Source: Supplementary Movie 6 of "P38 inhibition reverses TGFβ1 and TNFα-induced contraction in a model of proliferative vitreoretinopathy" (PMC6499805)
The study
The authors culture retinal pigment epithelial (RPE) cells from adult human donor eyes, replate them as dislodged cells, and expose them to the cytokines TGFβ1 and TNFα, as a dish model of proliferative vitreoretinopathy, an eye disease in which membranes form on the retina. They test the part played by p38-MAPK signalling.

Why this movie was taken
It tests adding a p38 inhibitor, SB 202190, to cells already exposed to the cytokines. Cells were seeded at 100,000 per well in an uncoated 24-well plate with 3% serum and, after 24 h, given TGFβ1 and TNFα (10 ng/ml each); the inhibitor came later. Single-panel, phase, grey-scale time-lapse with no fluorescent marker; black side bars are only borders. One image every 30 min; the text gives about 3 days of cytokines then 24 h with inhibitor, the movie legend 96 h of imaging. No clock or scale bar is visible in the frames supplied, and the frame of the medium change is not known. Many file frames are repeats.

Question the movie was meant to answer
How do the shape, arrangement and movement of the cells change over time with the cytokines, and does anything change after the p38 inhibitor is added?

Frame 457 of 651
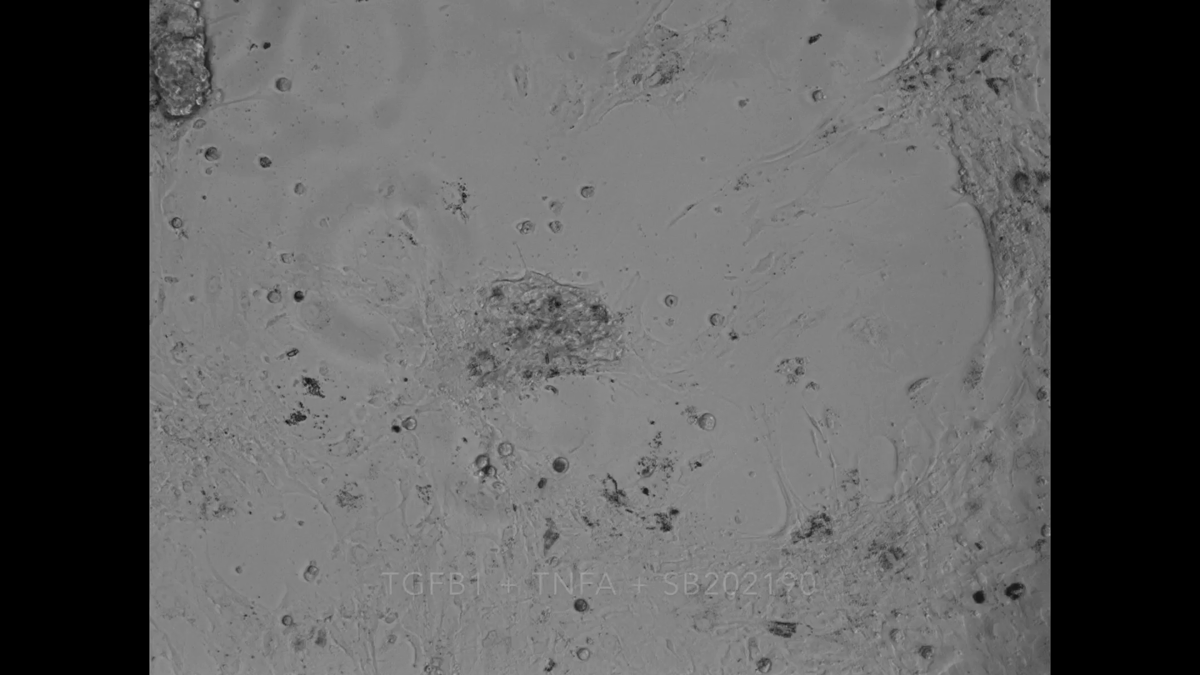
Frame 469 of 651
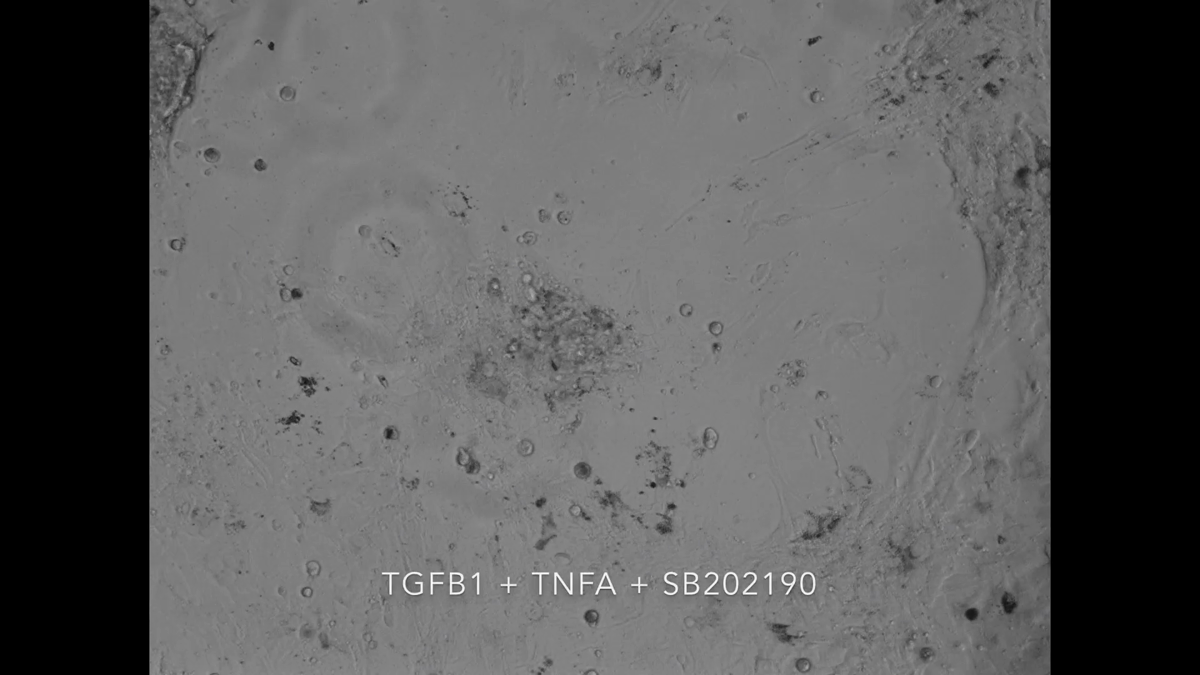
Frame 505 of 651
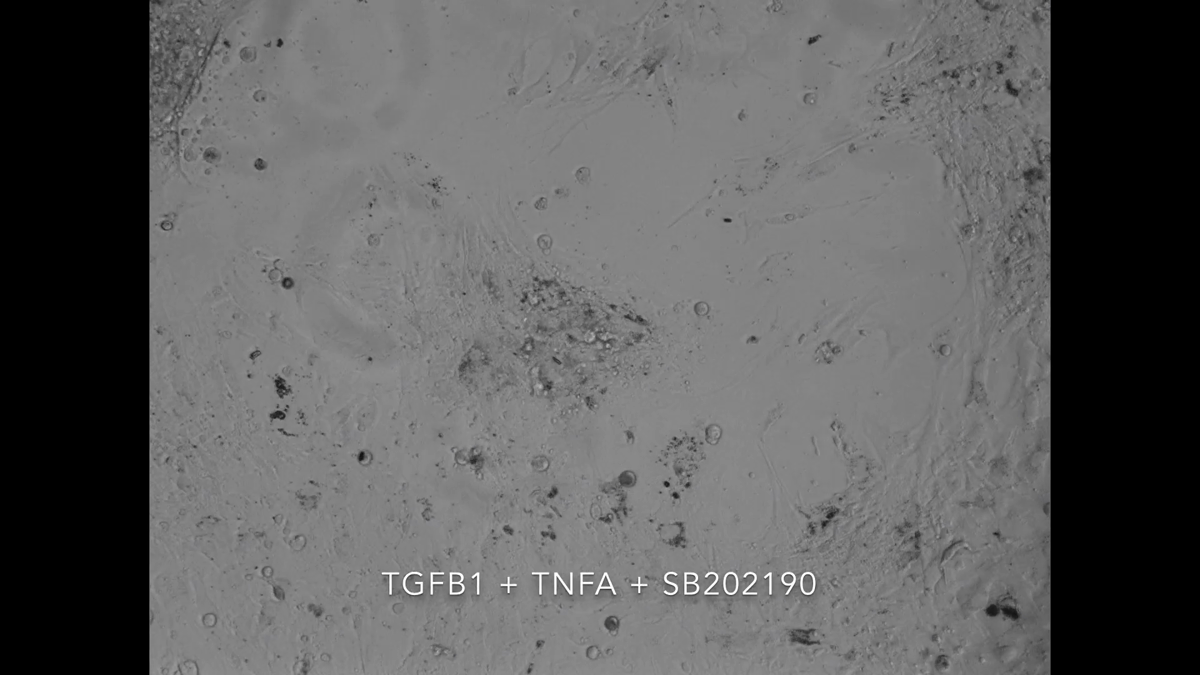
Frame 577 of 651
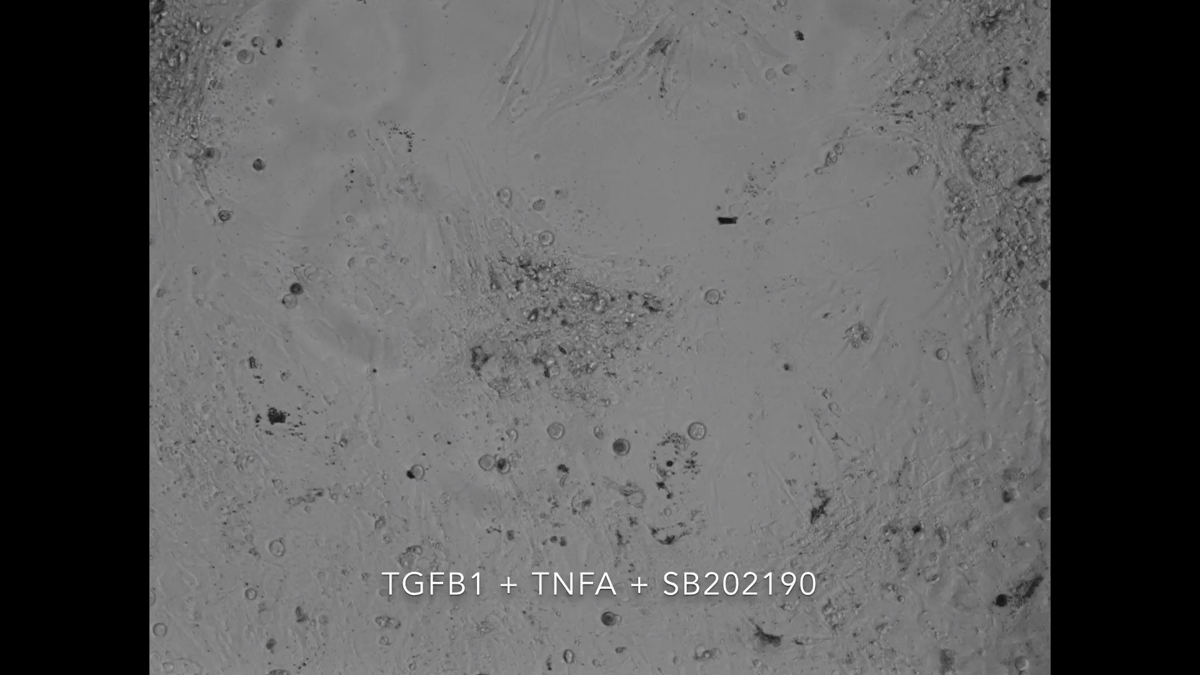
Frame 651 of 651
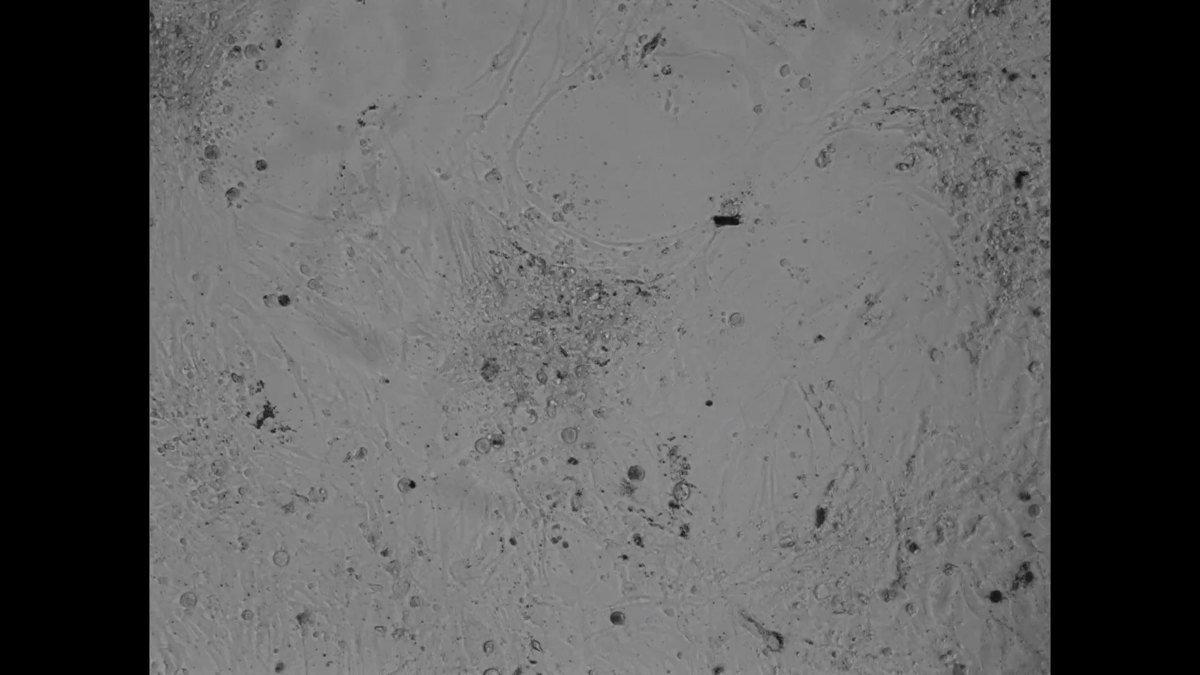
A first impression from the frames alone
Contracted RPE masses relax and re-spread after SB 202190, while cells stay spindle-shaped. Seen: the dense central aggregate loses its dark smooth rim within about 2 h of the field jump. It fans out slender cells by about frame 505 and keeps flattening to the end. The corner mass softens over the same period. Cells still move, pigmented cells change shape, and no cobblestone sheet forms. Inference: p38 activity is needed to maintain the condensed state, not only to start it, and contraction is separable from elongation and motility. Matrix in the aggregate evidently does not lock it irreversibly. The first loosening coincides with handling, so drug specificity is unproven.

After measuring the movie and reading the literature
Contracted eye-cell clumps loosen after p38 inhibitor
A dense clump of human retinal pigment cells, pulled together by two cytokines, loosens about one to four hours after the first image labelled with a p38 inhibitor and spindle-shaped cells then spread from it; this is the result the paper itself reports in its title.

What cannot be tested comes first. No movie shows a vehicle medium change on contracted masses, and Movie 6 is the only inhibitor film, so cause and mechanism are not settled by the pixels.

Retinal pigment epithelial cells given TGFbeta1 and TNFalpha pull together into dense masses. In Movie 6 the film is cut at a held image (frames 427-455) and resumes at 457 with a 99-pixel field jump and the inhibitor label; the gap is of unknown length.

The central mass does loosen (1 of 1 measured). Dark area relative to background is 7104 px at 455, 6088 at 457, 6403 at 463, 3432 at 475 and 2791 at 651. Most of the loss thus falls about 1-3 h after the first labelled image. Part, 14-28% by measure, is already present at 457, and the mass is wider then. At the mildest threshold the whole fall is small. Core flow, calibrated on synthetic dilations, is contraction before (-0.50), dilation for about 12 h (+0.32, +0.23), then slight contraction (-0.22); a second method agrees. The late widening is cells and debris spreading, not further stretching of the core.

The corner mass softens to the eye and loses texture contrast, but its dark area does not fall, and it is cut by the frame edge. The right-hand edge frays to the eye without measurable dilation. Cells remain elongated. Two of two TNT-only masses tracked in Movies 4 and 5 show no net dilation.

The best reading, inferred, is that the inhibitor lowers the tension holding the mass. That is the source paper's own claim (PMC6499805, opened), with reversal within 9 h, Fig. 6b images and Fig. 6c counts. In 6c all 6 plotted wells of each inhibitor arm lie below all 6 TNT wells, although the text says n = 8. By the Fig. 6a design the TNT wells also had their medium changed, which partly answers the handling doubt. Whether p38 is the target in reversal remains open: BIRB 796 and siRNA were reported for prevention, and SB202190 acts on other pathways (PMC3154272, opened). Separation of contraction from motility is not supported, since the drug slowed scratch closure.

What is left as new is small: timing in one mass, and spindle shape where the paper says 'more epithelial-like'. A crystal-like rod grows from frame 481; its nature is unknown. Verdict: partly confirmed, already in the source paper.

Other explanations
1. Medium change or handling as main cause, about 15%. For: 14-28% of dark area lost and wider mass already at 457; the gap is of unknown length, so early drug action would look the same. Against: the larger fall comes at 463-475; Fig. 6c TNT wells, whose medium was also changed by the design in 6a, keep more membranes, as an end-point count.
2. Off-target action of SB 202190, about 25% as main or joint cause. For: vacuoles from about 2 h in several cell types, not with BIRB 796, and altered ERK, Akt, S6 and JNK phosphorylation in HT29 (PMC3154272); loosened masses look granular. Against: BIRB 796 and siRNA agree in prevention.
3. Toxicity or disintegration, about 10%. For: debris around the masses, and a growing crystal-like rod of unknown nature. Against: elongated attached cells spread to the last frame. No viability test was found.
4. Focus or lighting, under 5% for the whole effect. For: background grey varies 126-133 and fine texture of the empty reference area 3.0-4.5. Against: the fall survives background correction at the two stricter cuts.
5. Spontaneous relaxation, about 5%. For: Movie 4 textured area rises 48583 -> 86573 px late. Against: that region takes in a merging strand, and its core flow is negative.
The percentages are judgements and overlap.

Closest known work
PMC6499805 (opened; the source and nearest paper): same experiment and same finding. Left as new: only timing detail of one mass (core dilation for about 12 h, then none) and the remark that cells stay spindle-shaped.
PMC3154272 (opened): SB202190 vacuoles and signalling changes that do not depend on p38; same drug, other cells, no contraction.
PMC10803372 (search abstract only): PIKfyve as off-target of these inhibitors.
PMC4672058 (search abstract only): TGF-beta1, p38 and gel contraction assay in Dupuytren's fibroblasts.
PMC6748436 (search abstract only): salinomycin blocks RPE EMT; different drug.
No other paper on p38 inhibition relaxing contracted RPE masses appeared; the search matches titles and abstracts only.

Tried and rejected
Low-threshold texture components merged the mass with its surroundings. Splice strain rejected: two methods disagree in sign. First flow-control run gave no output, rerun lighter. Movie 4 texture area as spontaneous relaxation rejected after flow and viewing. Dark area as a measure of corner loosening failed, so the earlier statement that two masses behave alike was narrowed. The earlier reading that thickness is kept across the splice was also narrowed. Fig. 6b was not matched to a field of Movie 6.

